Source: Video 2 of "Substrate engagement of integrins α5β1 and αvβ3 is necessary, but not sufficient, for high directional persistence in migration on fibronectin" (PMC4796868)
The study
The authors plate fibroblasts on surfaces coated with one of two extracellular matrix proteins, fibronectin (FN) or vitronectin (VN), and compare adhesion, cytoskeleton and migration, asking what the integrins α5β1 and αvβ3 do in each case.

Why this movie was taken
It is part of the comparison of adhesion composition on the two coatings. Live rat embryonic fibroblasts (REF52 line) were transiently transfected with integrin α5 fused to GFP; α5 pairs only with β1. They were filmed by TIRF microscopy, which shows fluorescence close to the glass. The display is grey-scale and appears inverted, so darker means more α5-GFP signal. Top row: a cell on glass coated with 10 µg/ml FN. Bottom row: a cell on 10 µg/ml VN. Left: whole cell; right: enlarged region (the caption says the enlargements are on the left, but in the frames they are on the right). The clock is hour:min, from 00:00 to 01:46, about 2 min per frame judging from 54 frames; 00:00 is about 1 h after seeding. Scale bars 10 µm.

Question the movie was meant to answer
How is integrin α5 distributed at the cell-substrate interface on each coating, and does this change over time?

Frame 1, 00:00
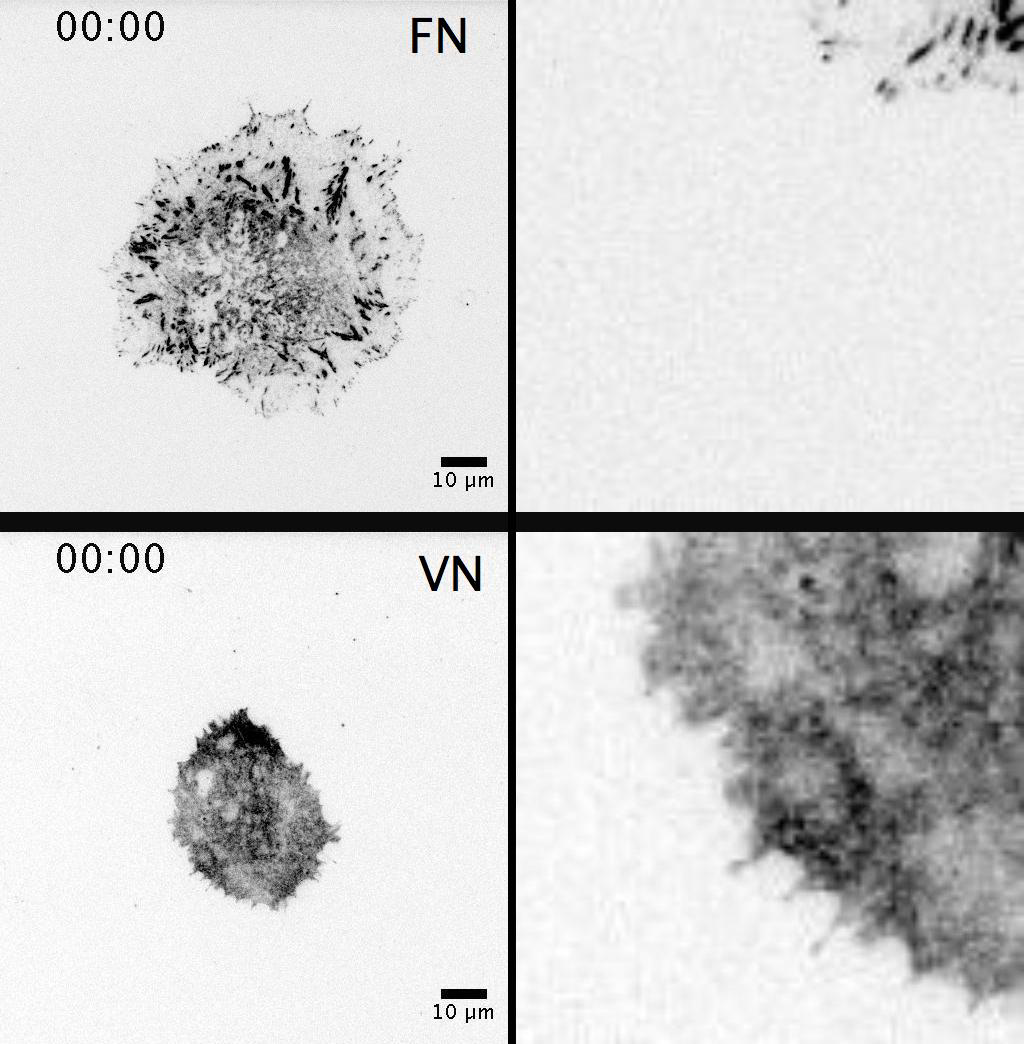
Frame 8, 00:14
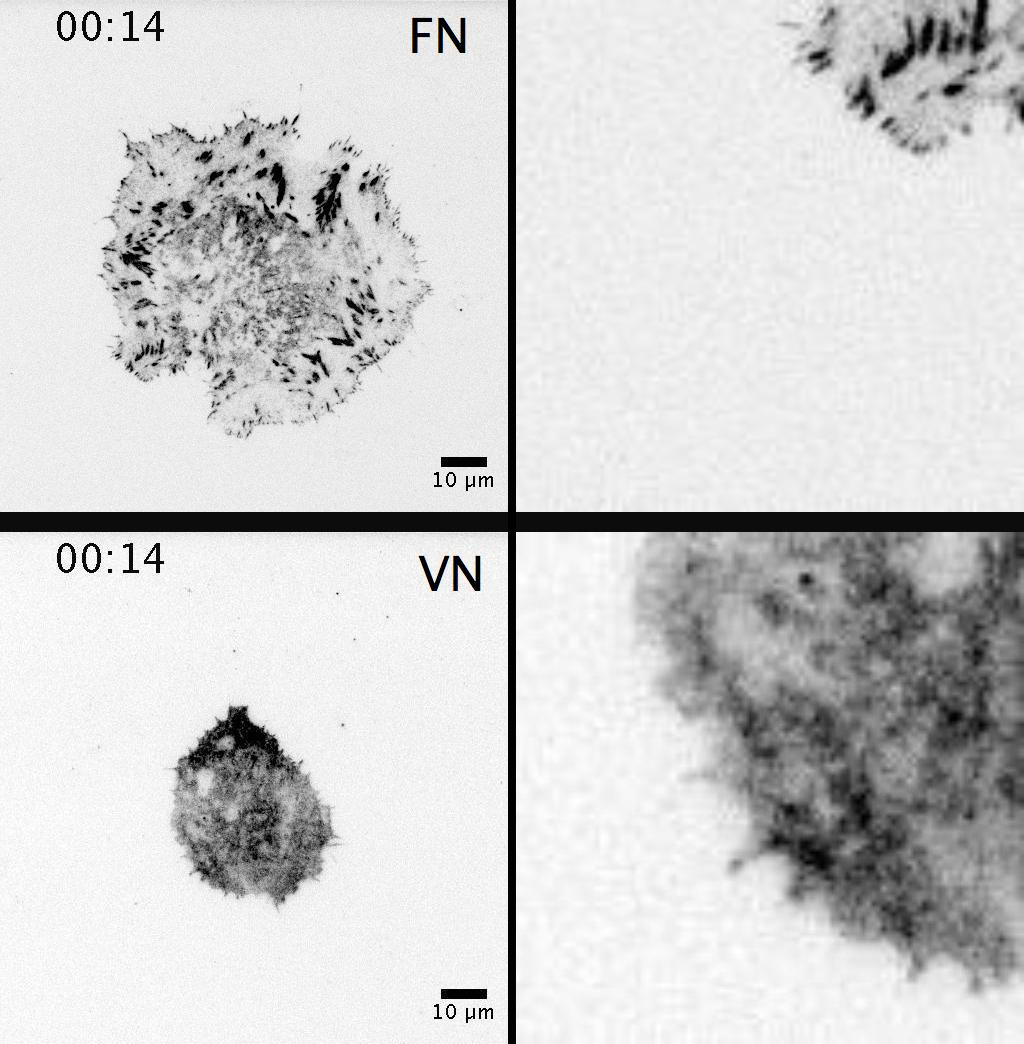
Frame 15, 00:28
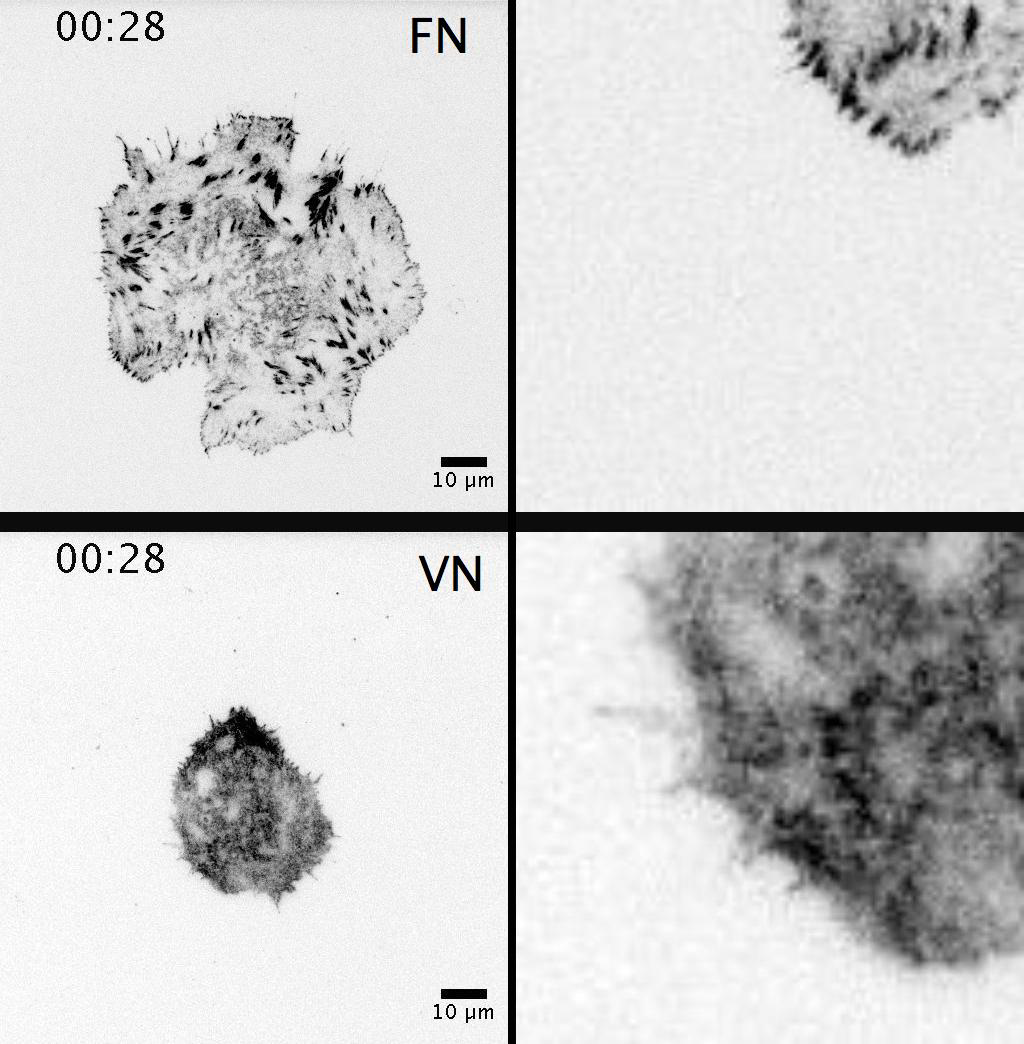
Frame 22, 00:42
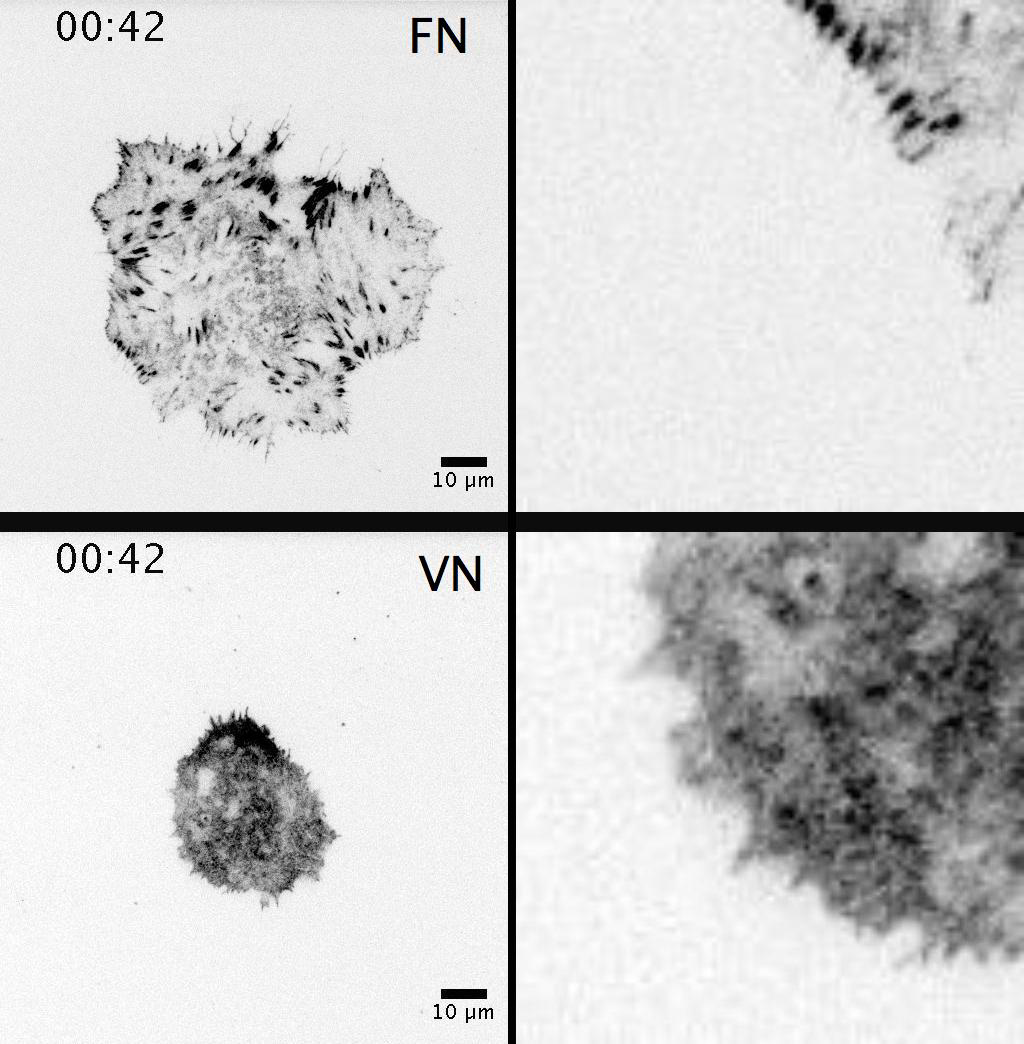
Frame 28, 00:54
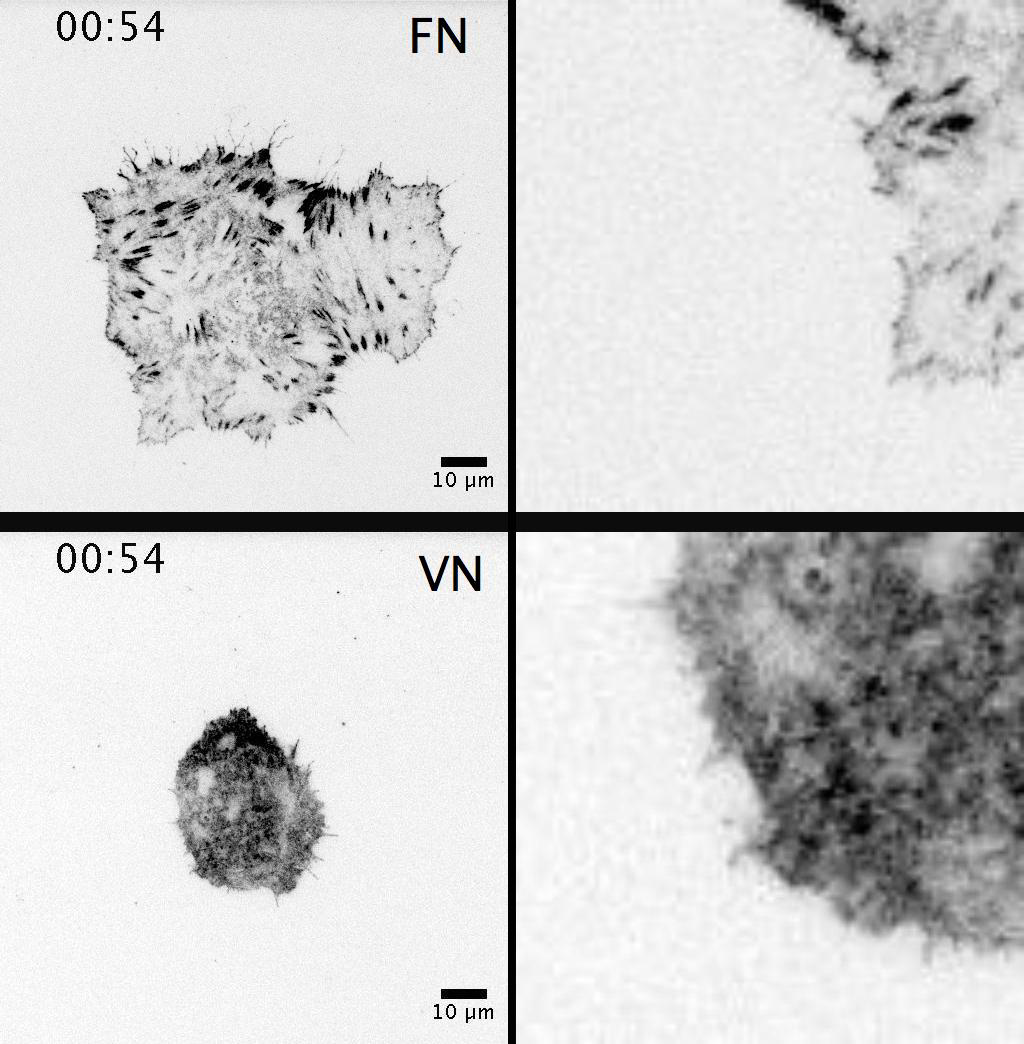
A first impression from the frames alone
A dot-in-a-ring α5 structure holds one place for the whole film while surrounding α5 reshuffles. Seen: a compact α5-dense spot sits in a paler halo, often with a partial dark rim. It is recognisable in every sheet from 00:00 to 01:46. Its form varies: a single dot at 00:00, 00:14 and 00:42, an open ring or double dot near 00:38 and 00:48, and a dot again at 01:46. By eye it is a few micrometres across at most. The notes describe pale patches and mottling but not this structure. Mottling around it changes between 2 min frames, so this α5 is held by something stable. Inference: it could be a membrane invagination or tubule touching the glass inside a lifted patch, a large α5-bearing endosome docked at the ventral membrane, a podosome-like or rosette contact, or a single spot of deposited fibronectin engaging α5. The last would be the only sign of local α5 engagement on VN.

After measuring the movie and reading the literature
A fixed integrin dot, probably trapped debris
In the one fibroblast filmed with this integrin label on vitronectin, a sub-micrometre bright dot with a pale moat stays put for 106 minutes; it keeps station with debris on the glass and has debris-like sharpness, so a particle trapped under the cell is the leading but untested explanation.

Two decisive tests are missing: no frame shows a known particle being covered by a cell and gaining a moat (no usable event among 10 candidates inspected), and nothing in a single colour separates alpha5-GFP from a particle's own fluorescence. The cause is therefore untested.

What is seen is one structure in the only alpha5-GFP cell on vitronectin. Alpha5beta1 does not recognise vitronectin, and the paper uses this movie to show it stays unclustered there. In 54 of 54 frames, one of them a copy, a sub-micrometre core sits in a pale moat. Core, moat and surround levels are steady for 106 minutes. The enlarged panel is a 5.1x magnification of the whole-cell panel.

Two parts of the first reading do not stand. The dot, double dot and ring are best read as noise on one two-lobed shape, because averages of each third look alike. Surrounding alpha5 does not simply reshuffle: patch correlation is still 0.53 after 20 frames, and 51 of 769 patches are more stable than the spot.

What holds it? A particle on the glass under the cell is my leading inference, about 55%. The spot follows the drift of five off-cell particles to about 0.05 um. Its core falls off as sharply as 5 of 5 debris particles, while the typical dot in this cell is broader (0.58 of peak height left at one pixel, debris 0.51-0.61, cell median 0.78). Debris density predicts about one such particle beneath the cell.

Several measurements do not help or go against it. Debris has no second lobe or rim. Core brightness does not vary with debris brightness (r=0.04), single-step motion agrees poorly, and the moat itself sharpens the core. The cell barely moves and its patches also follow the drift, so attachment to glass rather than cell is only weakly shown.

A bare membrane fold is the main rival. Local fibronectin is less likely: the supplement reports limited fibres under cells on vitronectin but none deposited on the substrate. Clathrin lattices are long-lived but described for alphavbeta5 and opposed by active alpha5beta1. Podosomes place integrin in the ring and are short-lived.

Four other movies gave no convincing match, but none carries alpha5. The passages and figures of the paper that I examined do not mention it. I rate it low: one unexplained dot in one cell, most likely debris.

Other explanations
All probabilities are inference. (1) Membrane fold, invagination or tubule touching the glass in a lifted patch, no particle: about 20%. For: moat, two lobes, long-lived pale patches nearby. Against: no direct evidence, needs an anchor for 106 min. (2) Long-lived clathrin plaque or other non-focal adhesion with alpha5: about 8%. For: such lattices are long-lived and occur on VN. Against: described with alphavbeta5 and opposed by active alpha5beta1. (3) Cell-made fibronectin speck engaging alpha5: about 7%. For: Fig S1E, limited FN fibres under cells on VN. Against: same figure, no deposition on the substrate, and S1D, no FN adsorbed on VN. (4) Docked endosome about 4%: 106 min at one point is not expected (established knowledge). (5) Podosome about 3%: integrin is in the ring and lifetime is short. (6) Camera or optics dirt about 3%: it moves with the stage drift and is not seen at the same panel position in the FN cell, though crops may not share camera coordinates.

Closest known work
Nearest opened: PMC10225744 (passages), flat clathrin lattices and reticular adhesions. Same: stable ventral structures, compatible with VN. Differs: alphavbeta5, alpha5beta1 is the opposing integrin, no lone dot with moat described in the passages read. PMC10920918 (passages): long-lived alphavbeta5 scaffolds; different integrin and form. PMC7070051 (passages): podosome-like structures in the same REF52 line, 0.5-2 um; differs: beta3 ring around an actin core, fluid RGD membrane, short life. PMC10567576 and PMC5765046 (search listings only): curved alphavbeta5 adhesions; podosome rosettes. What is left as new is only one unidentified alpha5-channel dot with a moat in one cell.

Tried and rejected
Spliced or repeated frames: one copy, does not explain persistence. Bleaching: no decline in the cell. Fixed camera dirt: disfavoured by co-drift. Real shape switching: not supported by averages. Unique stability: rejected. Brightness co-variation with debris: r=0.04, inside the range of random cell pixels (-0.27 to 0.22), uninformative or mildly against. Ring score in other cells: not discriminating, focal adhesions score as high (FN 28-38, beta3 32-35). Particle covered by a cell: no usable event among the 10 candidates inspected. Sharpness against ordinary cell dots: run as a control and favours debris.

